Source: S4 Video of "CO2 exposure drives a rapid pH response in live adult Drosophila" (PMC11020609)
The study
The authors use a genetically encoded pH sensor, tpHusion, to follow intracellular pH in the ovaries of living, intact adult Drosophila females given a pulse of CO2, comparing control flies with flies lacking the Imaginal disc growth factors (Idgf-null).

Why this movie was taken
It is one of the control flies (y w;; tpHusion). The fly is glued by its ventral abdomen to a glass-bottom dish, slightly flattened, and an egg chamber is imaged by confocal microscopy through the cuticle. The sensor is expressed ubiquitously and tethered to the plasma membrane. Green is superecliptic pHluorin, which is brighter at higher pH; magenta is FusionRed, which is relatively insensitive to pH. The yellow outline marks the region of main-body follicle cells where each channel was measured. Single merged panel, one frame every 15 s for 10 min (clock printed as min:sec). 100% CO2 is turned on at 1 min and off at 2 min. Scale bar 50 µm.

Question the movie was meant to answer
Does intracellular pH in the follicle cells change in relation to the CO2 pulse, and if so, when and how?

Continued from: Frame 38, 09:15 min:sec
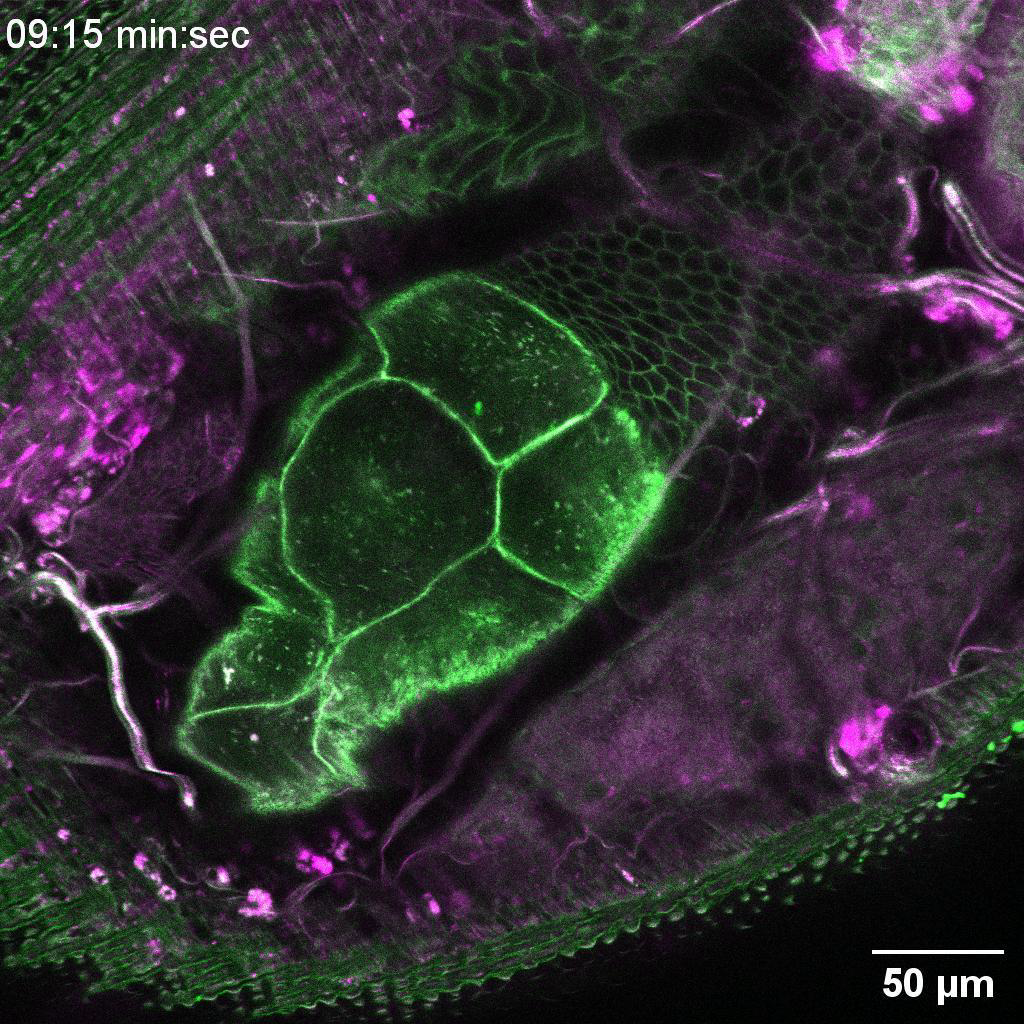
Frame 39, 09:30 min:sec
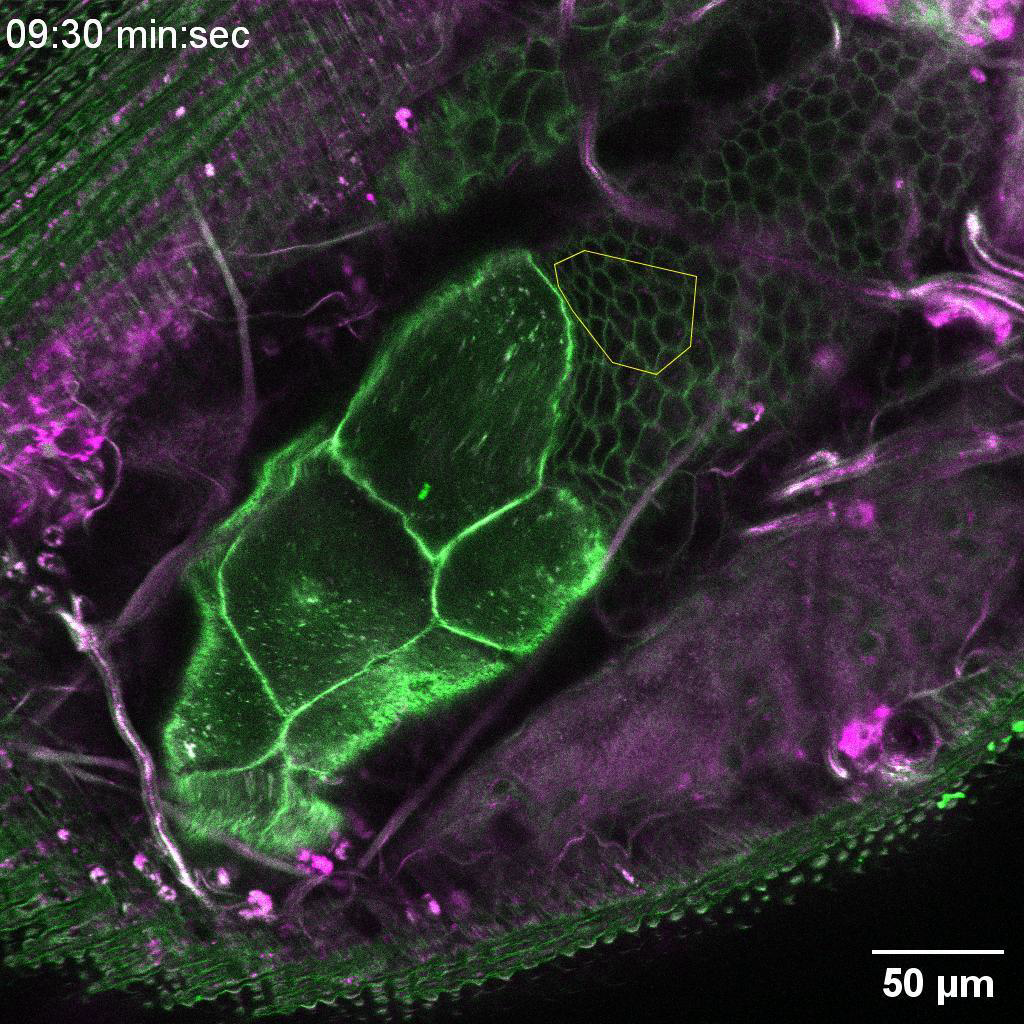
The egg chamber recoils from the oocyte-directed squeeze. Nurse-cell junctions nearest the follicle sheet travel about 40 µm back toward the tip, while a bright cluster of puncta inside a nurse cell at the tip moves only about 30 µm. The chamber is therefore deforming as well as sliding. The nurse cell nearest the sheet, whose far end stays against it, is drawn out into a long profile, and the crimped flank near the tip smooths as the cell carrying the bright cluster lengthens. The tip cell beyond it becomes shorter and wrinkled, as if pressed against surrounding tissue, though tilt may contribute.

Many follicle cells flattened at 09:15 are broader polygons again, while those against the drawn-out nurse cell are narrow, supporting elastic deformation over rearrangement. A trachea beside the tip loses its bend and extends, and the adjacent tube reopens into polygons, consistent with muscle relaxation or an opposing contraction.

The measurement outline returns in a trimmed shape that leaves out the intruding nurse cell. The follicle cells within it are clearly pHluorin-positive, and nurse-cell membranes keep their pHluorin excess, so the recovered pH appears to hold despite the strain.

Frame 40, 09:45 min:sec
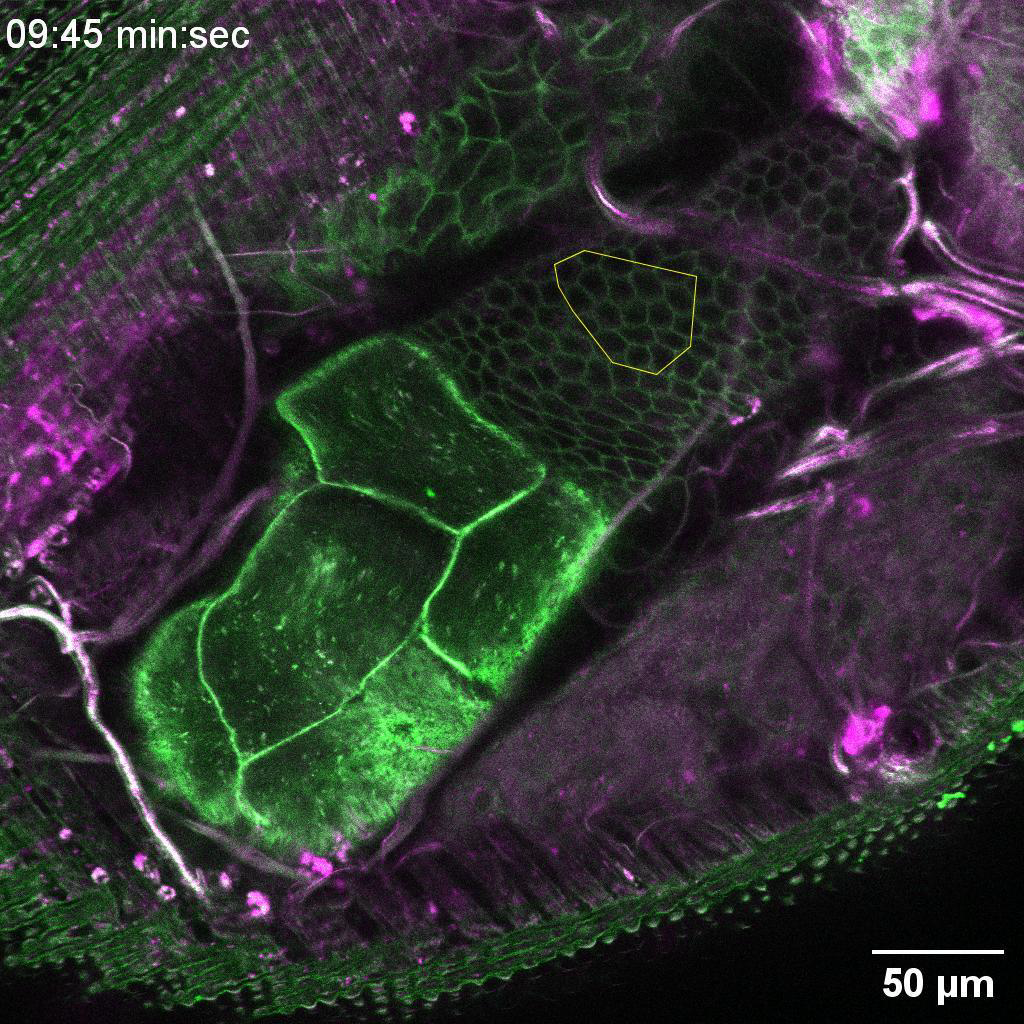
The nurse-cell cluster stretches and pivots rather than simply recoiling, so the nurse cells change shape more than position. The far end of the nurse cell nearest the follicle sheet, still against the sheet at 09:30, pulls back more than 50 µm and the cell becomes short and broad. The junction at its base moves about 10 µm toward the oocyte, while the junction nearer the tip moves about 20 µm the other way, so the central nurse cell between them lengthens from about 80 to 120 µm, and the wrinkled flank near the tip rounds out. Cytoplasm passing between the cells is unlikely in 15 s. The small tip cell and its bright cluster have left view, so tilt of the chamber plus elastic deformation fits better.

Follicle cells fill the space the sheet-side nurse cell vacated. Those bordering the nurse cells are narrow, while those farther away are regular polygons, so strain is concentrated near the nurse cells. Striations appear inside the nearby body wall, which may be contributing to the movement alongside ovarian muscle.

The outline samples different follicle cells again, but these remain pHluorin-positive, as do nurse-cell membranes, with no evident pH change. The brighter patches on the outer nurse cells probably reflect a section grazing their cortex.

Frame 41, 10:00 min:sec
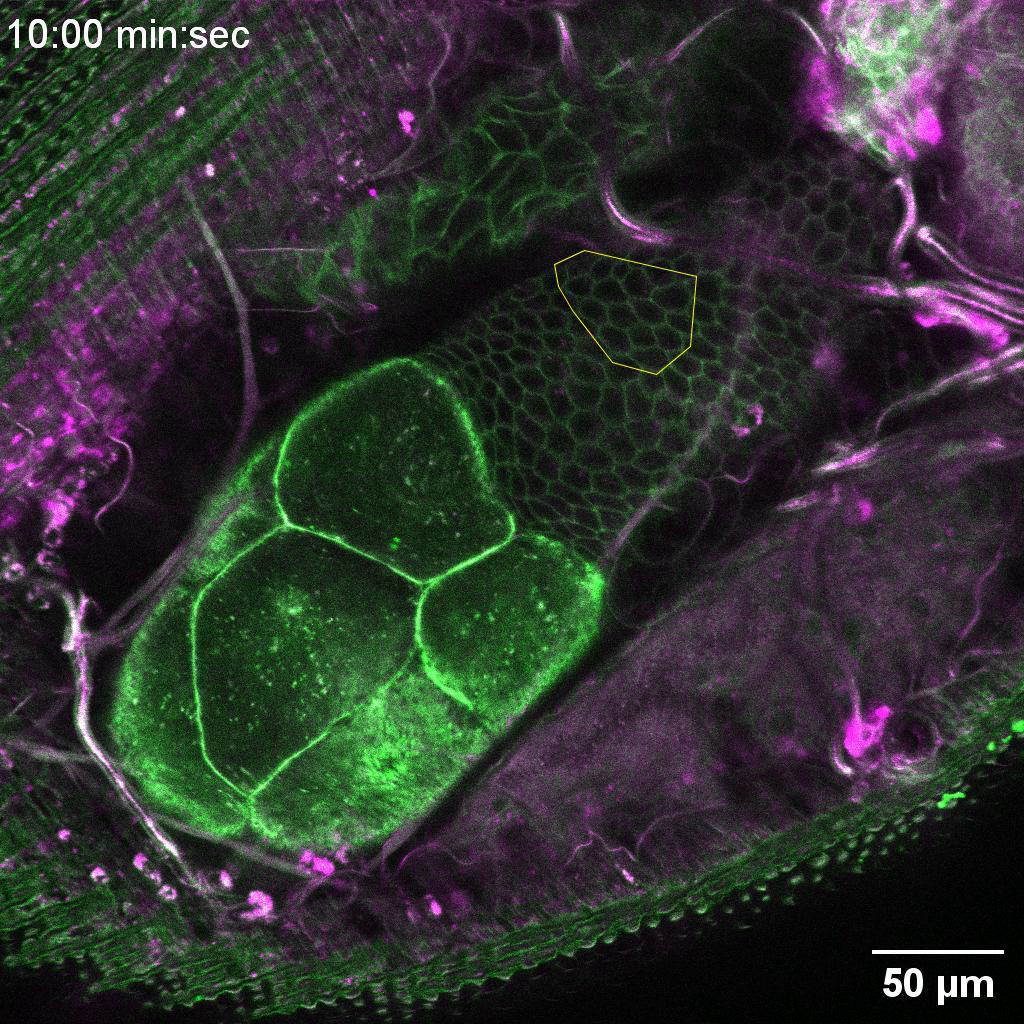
The egg chamber recoils toward its tip and the nurse cells round up. Junctions nearest the follicle sheet move about 20–25 µm toward the tip, but the tip-side junction only about 14 µm. The central nurse cell therefore shortens from about 120 to 105 µm, the angular nurse cell nearest the sheet becomes domed and the flank cell beside it bulges. Follicle cells beside them open from narrow profiles into broader polygons, supporting elastic release. Body-wall striations fade as the adjacent tube folds again, so several muscles are probably active, though tilt contributes.

Eight minutes after gas-off, follicle outlines, including the measured cells, remain pHluorin-positive, as do nurse-cell membranes. Over the whole movie, follicle-cell pH began to fall as the CO2 came on, reached its lowest apparent value at 02:00, began to rise by 02:15, and climbed for about six to seven minutes before levelling near 09:00. The pHluorin/FusionRed balance passed rest at about 06:30, but pHluorin itself regained its starting brightness only at 08:15–08:30 because FusionRed ended about a fifth dimmer. This fits CO2 loading and washout with buffering and probably acid–base transport. Return to rest is supported; an overshoot is not established.

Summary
Follicle and nurse cells acidify when CO2, probably arriving through tracheae, enters and hydrates to bicarbonate and protons faster than buffers and acid extruders compensate. The membrane-tethered sensor reports this as pHluorin loss while FusionRed largely persists. In air, both cell types were pHluorin-positive. The gas came on at 01:00, when follicle-cell pHluorin was already down by about a sixth; it had lost about 60% by 01:15 and about 90% by 01:45–02:00. After gas-off at 02:00 recovery began by 02:15 and was gradual: the pHluorin/FusionRed balance was about 70% of rest at 05:00 and reached rest at about 06:30, while pHluorin itself regained its starting brightness at 08:15–08:30 and levelled near 09:00. Nurse cells recovered in step, about 60% by 04:45. CO2 washout probably drove most of this, with any contribution from transporters hidden.

Meanwhile muscle, probably ovarian sheath and body wall, pushed and tilted the chamber. Movement nearly stopped from 01:15 to 02:15 and returned by 02:30. Large lurches at 08:45–10:00 deformed nurse and follicle cells reversibly without an evident pH change.

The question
Yes: follicle-cell pH falls during the CO2 pulse and recovers afterwards. The movie answers direction and timing clearly, and size only partly. The balance in the measured cells is about 0.96 at rest, 0.78 at 01:00, 0.41 at 01:15, 0.11 at 02:00, 0.66 at 05:00, 0.92 at 06:15 and about 1.26 at 09:00–10:00. The whole sheet changes together, while FusionRed and the cuticle persist, so movement or focus cannot readily explain it. Other control flies show the same fall and gradual recovery. The final balance exceeds rest, but pHluorin had only returned to its starting brightness by 09:00 and FusionRed was about a fifth dimmer, so overshoot is not established; at 09:30–10:00 the outline samples different cells. Absolute pH needs calibration. One control fly cannot show what Idgfs do, and without an air-only pulse, cause rests on timing.

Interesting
1. FusionRed, the pH-insensitive reference, loses about a fifth of its brightness between 01:00 and 02:15 and does not return by 09:00. Steady bleaching fits poorly, because the later level is flat; a changed optical plane or weak pH or crosstalk effects may contribute. This makes the balance recover before pHluorin does. Confidence is moderate for the loss, low for its cause. Image without CO2, and calibrate with nigericin.

2. The chamber quietens at 01:15–02:15, then moves again while the cells are still acid. Four other control flies also become stillest late in the pulse and move again by 02:30, so a chance pause is unlikely. Ovarian muscle has its own myogenic rhythm (PMC1526757), so a direct effect of CO2 or acid on muscle may be needed besides nerve or synapse block. Confidence is high for the pause, low for its cause. Compare nitrogen and silenced motor neurons.

3. The paired nurse-cell puncta stay bright in the pHluorin channel throughout the CO2 pulse, while nearby membranes and most smaller puncta lose pHluorin excess. They may be autofluorescent bodies or sensor shielded from cytosolic pH. Confidence is moderate that they differ, low about identity. Image flies lacking the sensor and add organelle markers.

